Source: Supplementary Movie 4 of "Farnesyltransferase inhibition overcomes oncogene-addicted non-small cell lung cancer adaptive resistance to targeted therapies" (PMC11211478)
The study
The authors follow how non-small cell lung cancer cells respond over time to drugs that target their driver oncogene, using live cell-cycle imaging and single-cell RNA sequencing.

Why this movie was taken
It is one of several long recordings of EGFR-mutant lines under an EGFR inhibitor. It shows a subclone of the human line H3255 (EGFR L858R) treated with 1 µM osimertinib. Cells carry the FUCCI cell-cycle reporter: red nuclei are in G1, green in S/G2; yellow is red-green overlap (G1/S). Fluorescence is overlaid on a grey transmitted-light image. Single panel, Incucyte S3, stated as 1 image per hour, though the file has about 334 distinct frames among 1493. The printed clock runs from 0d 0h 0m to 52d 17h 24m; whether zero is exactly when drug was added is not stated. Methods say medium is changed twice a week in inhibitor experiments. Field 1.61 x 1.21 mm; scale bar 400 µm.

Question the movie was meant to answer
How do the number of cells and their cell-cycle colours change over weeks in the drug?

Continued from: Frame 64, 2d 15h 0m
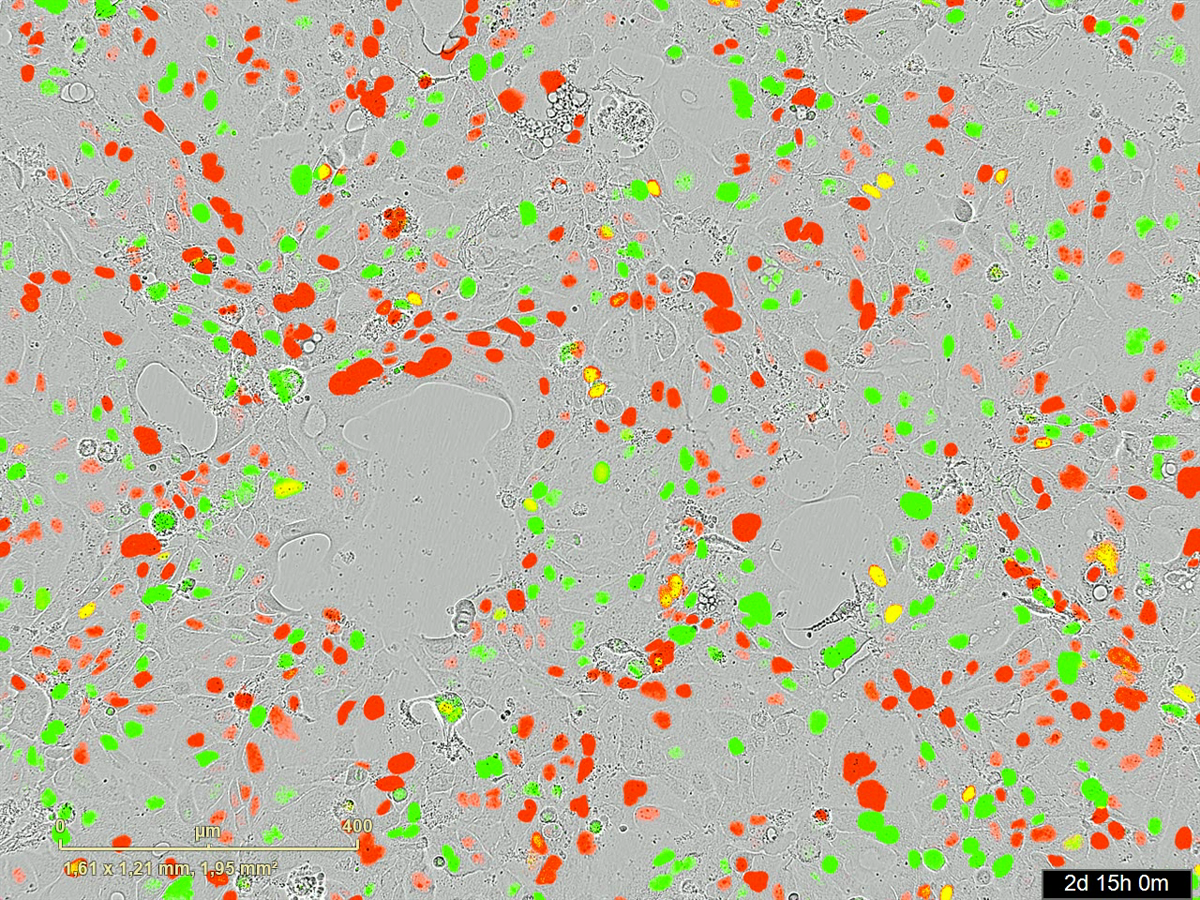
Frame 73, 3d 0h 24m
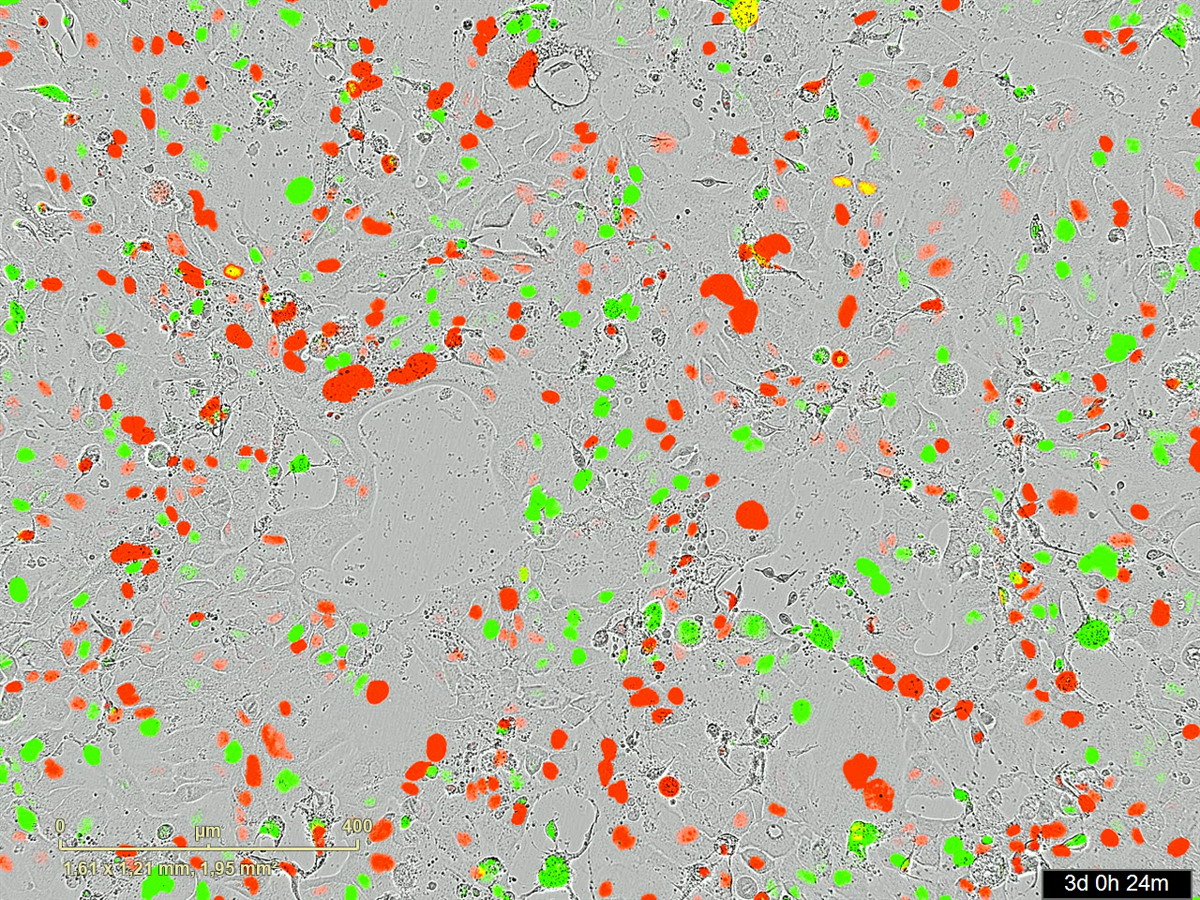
H3255 cells have begun dying across the sheet, in contrast to the isolated deaths seen before. At 66 h most cells are still flat and S/G2 nuclei are at their most numerous yet (about 265). By 69 h scattered cells shrink and pull into spindles, and by the current frame many are dark and blebbing, hung on thin retraction fibres and surrounded by fragments, with S/G2 nuclei down to about 205 and G1 from about 365 to 310. This looks like apoptosis, in which caspases would cut adhesion and cytoskeletal proteins. Both phases are hit: two S/G2 giants near the right-hand gap contract into granular bodies, and small G1 cells shrivel too. The paired G1 giants stay attached.

The onset fits loss of EGFR survival signalling; in H3255, the EGFR inhibitor gefitinib raises BIM rapidly (PMC2043012). Drug probably arrived after clock zero. Had it come with the suspected 42-45 h exchange, S entry would have gone on for almost a day, so a later addition is also possible; damaged medium conditions could also kill.

The paired nuclei beside that gap finish turning S/G2-positive by 69 h, but overlapping nuclei fall from about 30 at 63 h to under 10, so fewer cells now leave G1. One pair toward the top still overlaps, perhaps stalled. S/G2 cells remain, so arrest is incomplete.

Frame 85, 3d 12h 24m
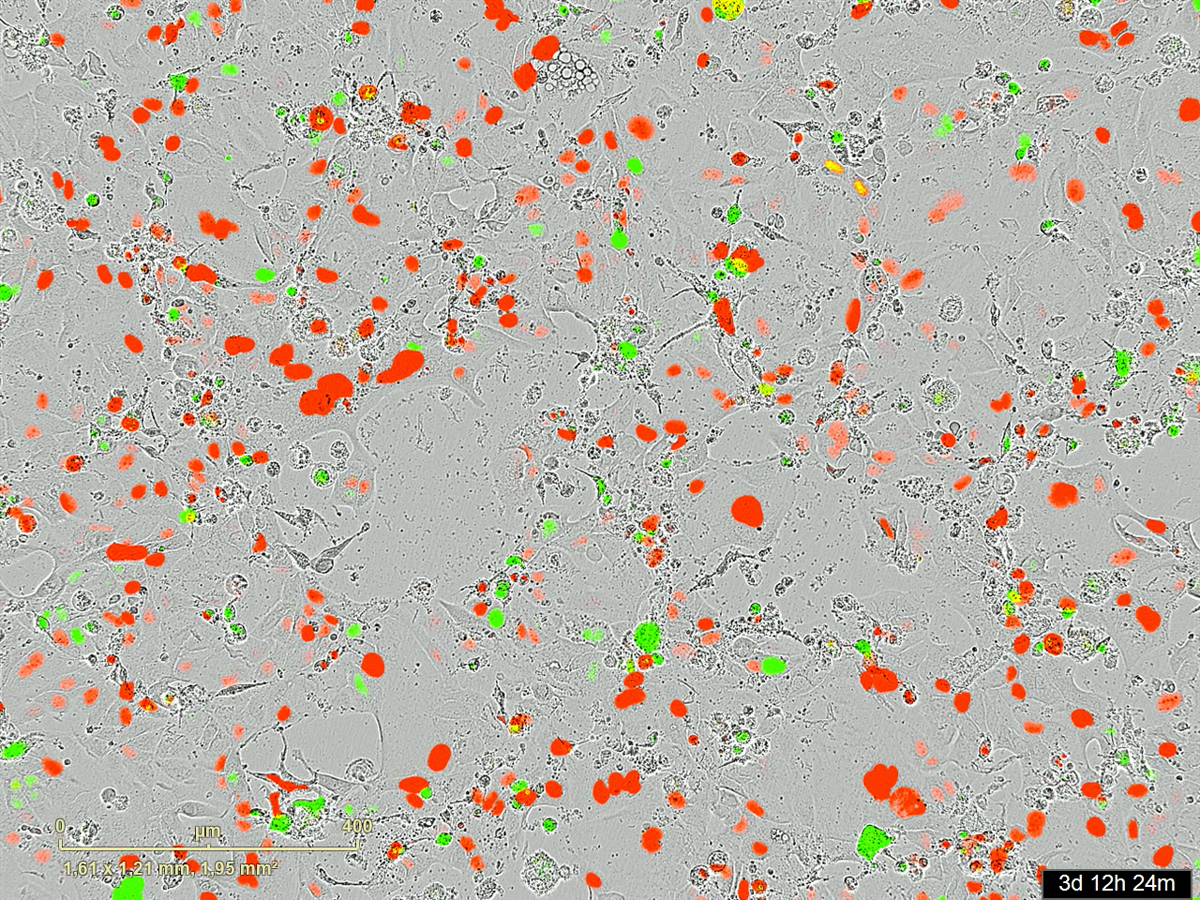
The H3255 population now becomes mostly G1 by losing its S/G2 cells, while death continues. S/G2 nuclei halve, from about 205 to 100 between 72 and 84 h, and some of those left are shrunken; countable G1 nuclei stay near 310. Divisions alone would have added G1 nuclei, so S/G2 cells are either dying or dividing into G1 while other G1 cells die or stay unlabelled. Scarce overlap still fits EGFR blockade, with low ERK and cyclin D presumably holding Rb active. Death of S/G2 cells is directly visible: the S/G2 pair by the right-hand gap separates by 78 h, one nucleus is drawn into a spindle at 81 h, and both are gone by 84 h without clear daughters.

New S entry looks rare. One small nucleus gains overlap around 78-81 h, but amid dying cells, so it is ambiguous. The long-overlapping pair toward the top remains double-positive, supporting a stall.

G1 is not fully protective. A fused-looking G1 giant stays broad until 81 h, then collapses to a narrow remnant on retraction fibres, while the paired giants and the single giant by the gap remain attached.

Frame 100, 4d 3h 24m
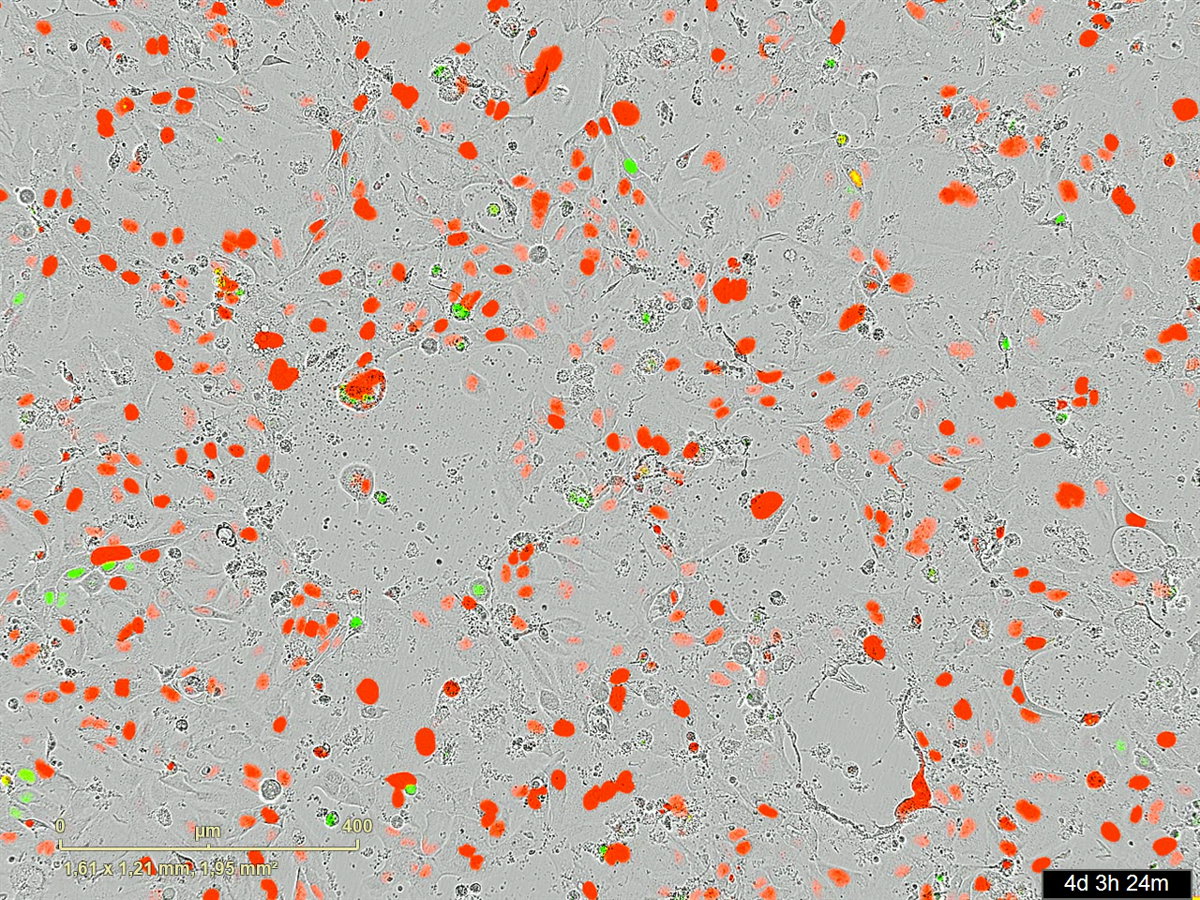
The attached H3255 survivors are now overwhelmingly in G1, consistent with sustained EGFR blockade and little cyclin D-driven S entry. Between 87 and 90 h, round, granular cells and debris vanish abruptly across the field, probably in another medium exchange, taking many S/G2-positive bodies with them. That drop therefore reflects removal of dying or dead cells as well as any cell-cycle exit. A few flat S/G2 cells persist near the left edge, but no convincing new S entry appears.

Death continues among G1 giants. The paired giants, intact at 87 h, collapse onto retraction fibres by 90 h; one becomes granular with patchy dual signal, and a swollen, rounded body remains by 99 h. Its overlap is more likely dying-cell fluorescence than S entry. A lower-right giant also contracts as a gap opens beside it around 96 h, whereas the single giant survives.

The long-overlapping pair is down to one narrow nucleus, suggesting that its stall ended partly in death.

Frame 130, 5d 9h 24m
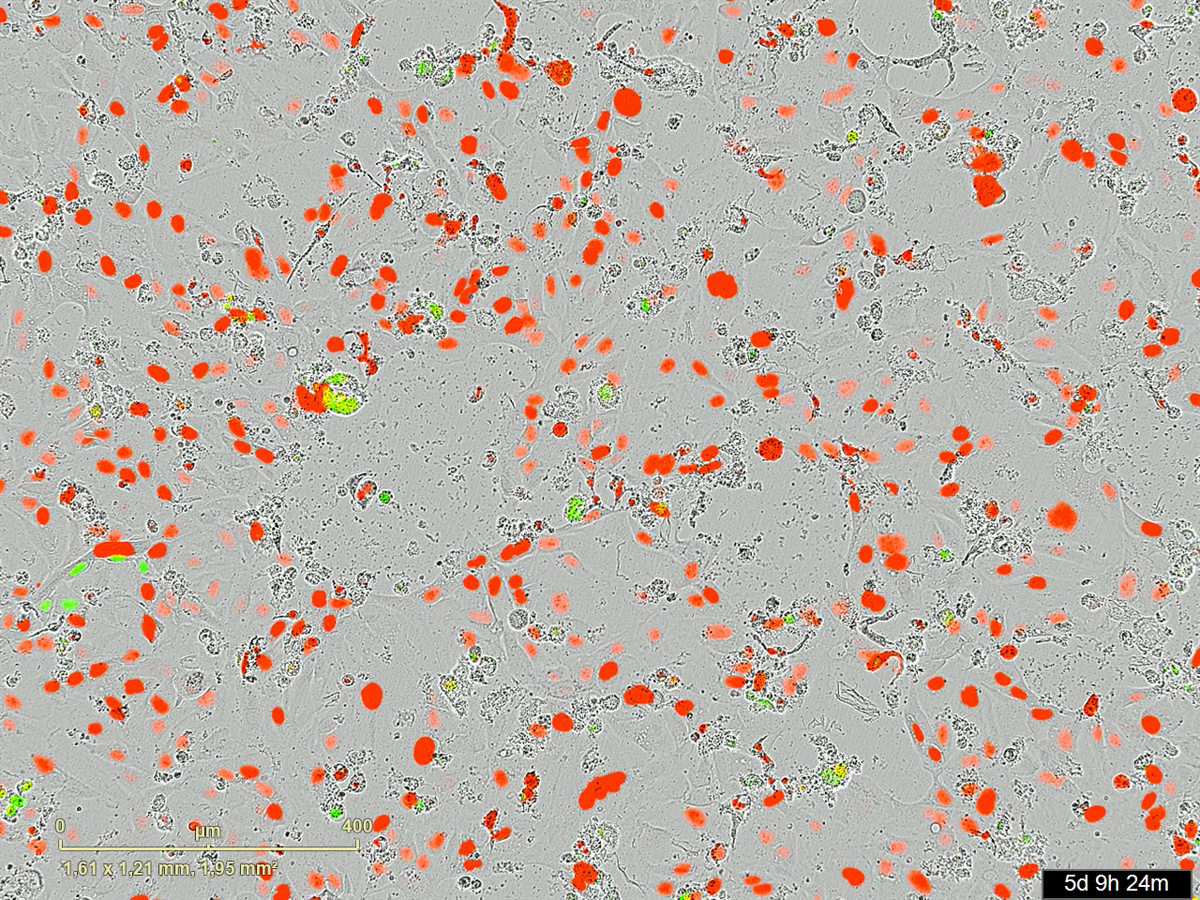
The attached H3255 population stays almost entirely in G1, and its G1-labelled nuclei become more numerous even as neighbours die: countable G1 nuclei rise from about 360 to 430, levelling off near 5d 4h. With few S/G2 cells left to divide, the likeliest source is unlabelled or faint cells, some perhaps recently divided, accumulating G1 reporter as they wait. That is what arrest before S phase predicts if osimertinib-type EGFR loss withholds cyclin D. No convincing S entry appears.

Death continues alongside. The lower-right giant lets go of its retraction fibres by 108 h, becomes a round, speckled body by 114 h, and is dual-signal debris by 129 h; neighbours have spread into its gap. A dying G1 cell can thus end up with overlap, supporting autofluorescence or altered reporter in dead cells rather than S entry. The swollen body from the paired giants likewise gains S/G2-channel signal without reattaching, beside an intact lobed G1 giant. The single giant is lost between 114 and 120 h, apparently shrinking into a granular body.

The last long-overlapping nucleus has also gone. Near the left edge, a few flat S/G2 nuclei persist for the whole 30 h without visible division, suggesting a stall outside G1, while the S/G2 group below them breaks up. Debris accumulates, with no abrupt clearance.

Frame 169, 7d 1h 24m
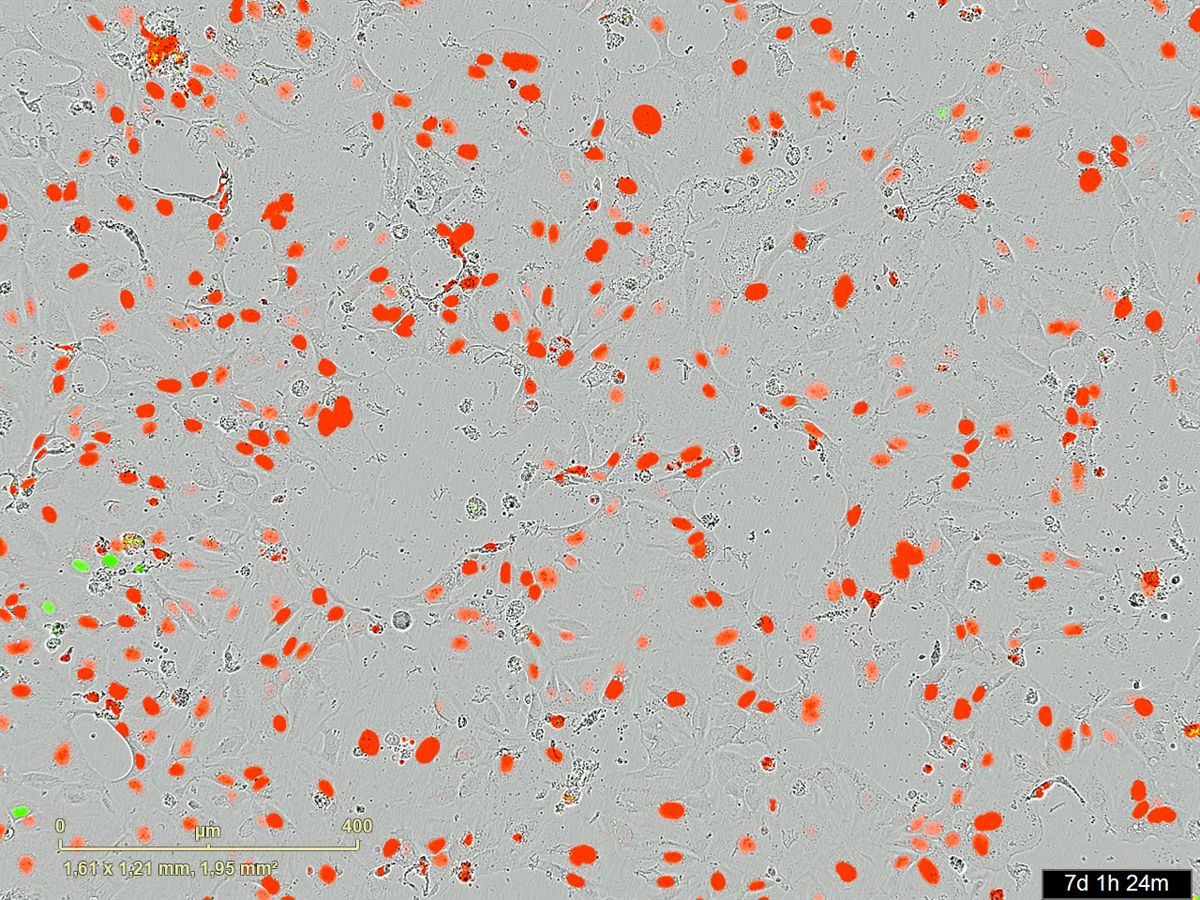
The remaining H3255 cells are settling into a drug-tolerant-looking state: attached, almost all in G1, and still losing members, though a few still leave G1. Between 5d 15h and 5d 18h granular bodies vanish together, again fitting a medium exchange. Most S/G2-channel and overlap signal leaves with them, strengthening the view that it came from dead cells, and G1 nuclei then fall only slowly, from about 365 to 340.

Two flat G1 cells switch phase. One, below the central gap's left side, loses its G1 reporter between 5d 18h and 5d 22h and gains S/G2 signal over the next 12 h, a clear S entry. By 6d 19h it contracts, then becomes a rounded ball without S/G2 signal and without daughters, so an attempted mitosis or death could explain its end. Another, at upper right, overlaps at 6d 22h and is S/G2-positive by 7d 1h. Both remain smoothly attached as they switch, unlike the corpses. EGFR blockade therefore leaves rare cells able to pass G1/S.

The swollen body left by the paired giants washes away, while the separate lobed G1 giant beside it stays. A flat-looking G1 giant above the centre is lost too. Near the left edge, a few flat S/G2 nuclei persist without evident division, while the large G1 nucleus beside them shrinks into a granular body with overlap. Elsewhere cells fragment, including along the strand beside the central gap.

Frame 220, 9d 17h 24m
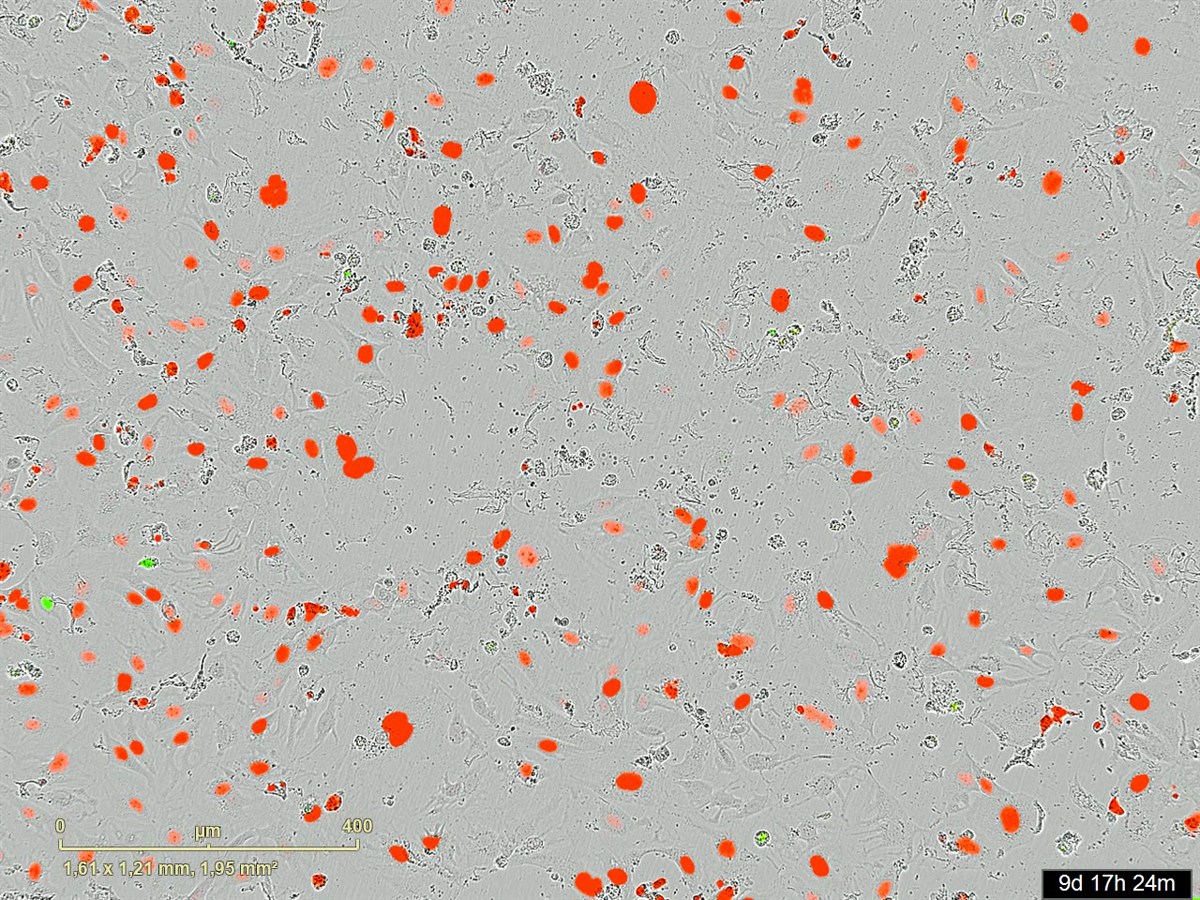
The H3255 population keeps shrinking, so G1 arrest and death continue side by side: countable G1 nuclei fall from about 340 to 250. After debris clears abruptly between 7d 13h and 7d 16h, probably at another medium exchange, fresh corpses build up again. The earlier slowdown in death was therefore not a settled plateau. The strand beside the central gap contracts and is debris by 8d 6h, while in the cluster above the gap several G1 nuclei give way to speckled clumps later on, consistent with caspase-driven apoptosis.

The upper-right cell that had entered S keeps a flat S/G2 nucleus for over a day. At 8d 10h it is round on a retraction fibre, with its S/G2 signal drawn into a central bar like the earlier metaphase-like figure. By 8d 21h it is gone and no daughters can be identified, so whether it divided or died is open.

Near the left edge, two S/G2 nuclei outlast the clearance. One contracts between 8d 6h and 8d 10h into a dark, angular body that then drifts, so it is dying; the other stays flat, still without division.

Several large G1 cells endure. Two lower-left giant nuclei draw together and stay clustered, while the lobes of the giant beside the central gap move apart. Both keep the G1 reporter, so this is probably nuclear repositioning by cytoskeletal forces; whether the first pair shares cytoplasm is unclear.

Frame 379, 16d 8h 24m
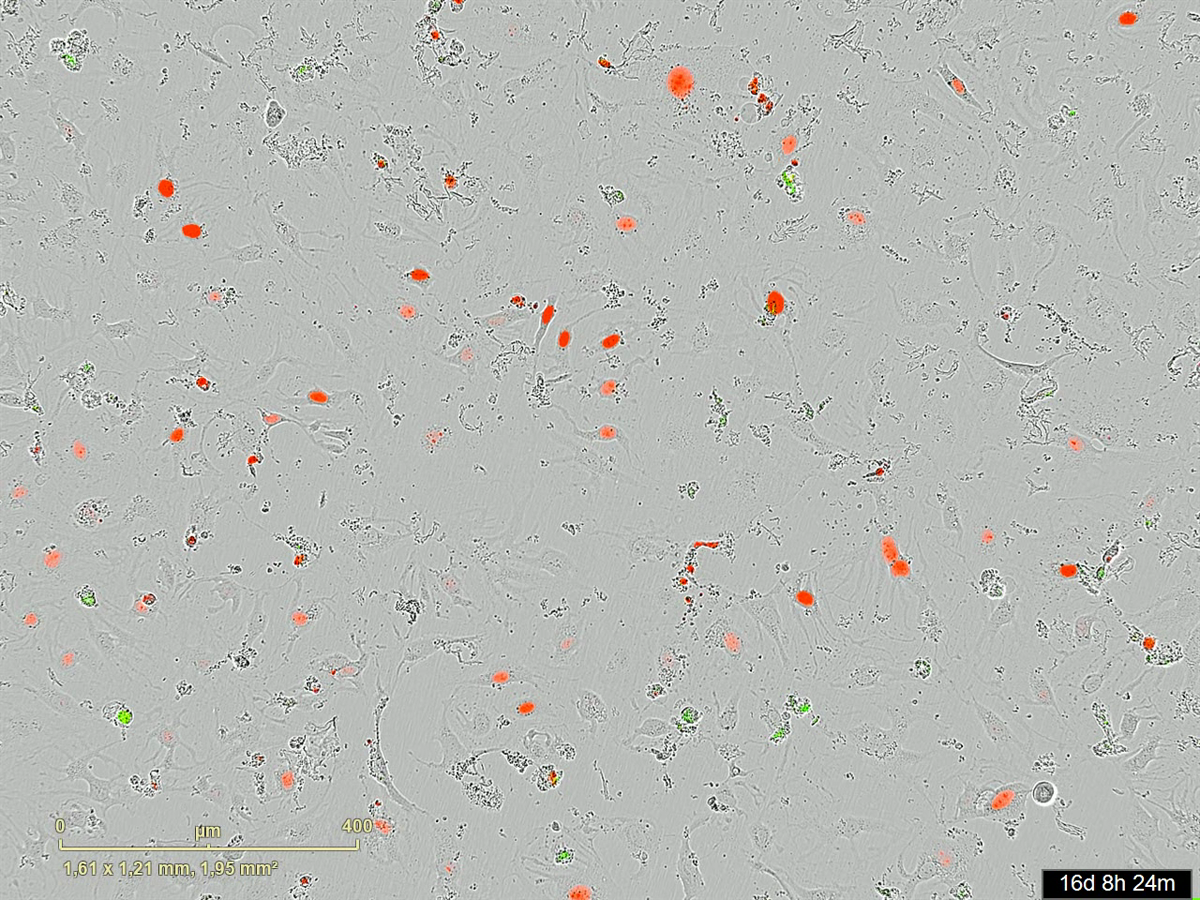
The H3255 population is losing its strongly G1-positive cells, mostly through death, leaving sparse attached survivors; countable G1 nuclei fall from about 250 to under 60. Three large G1 giants, including the one beside the central gap, keep their nuclei until about 10d 20h. By 11d 23h they are contracted, granular bodies, two of which then show mixed reporter signal, and by 14d 2h all have gone with much of the debris, probably at a medium exchange. Endurance on drug was therefore delayed death for these cells. The last S/G2 nucleus near the left edge stays flat until 11d 17h, then is a small, condensed body inside a collapsed cell by 11d 20h. Its roughly eight days in S/G2 since the first big loss of cells thus end in death and not division.

Death does not explain all the lost signal. Many flat, spread cells now have little or no reporter, and the single giant toward the top dims in place between about 14 and 16 days without gaining S/G2 signal. Reduced reporter expression, promoter silencing or survival of weak expressers could contribute, so counting bright nuclei now understates survivors. No convincing S entry appears, although unlabelled cells cannot be staged; the remaining S/G2-channel signal sits mainly in granular corpses.

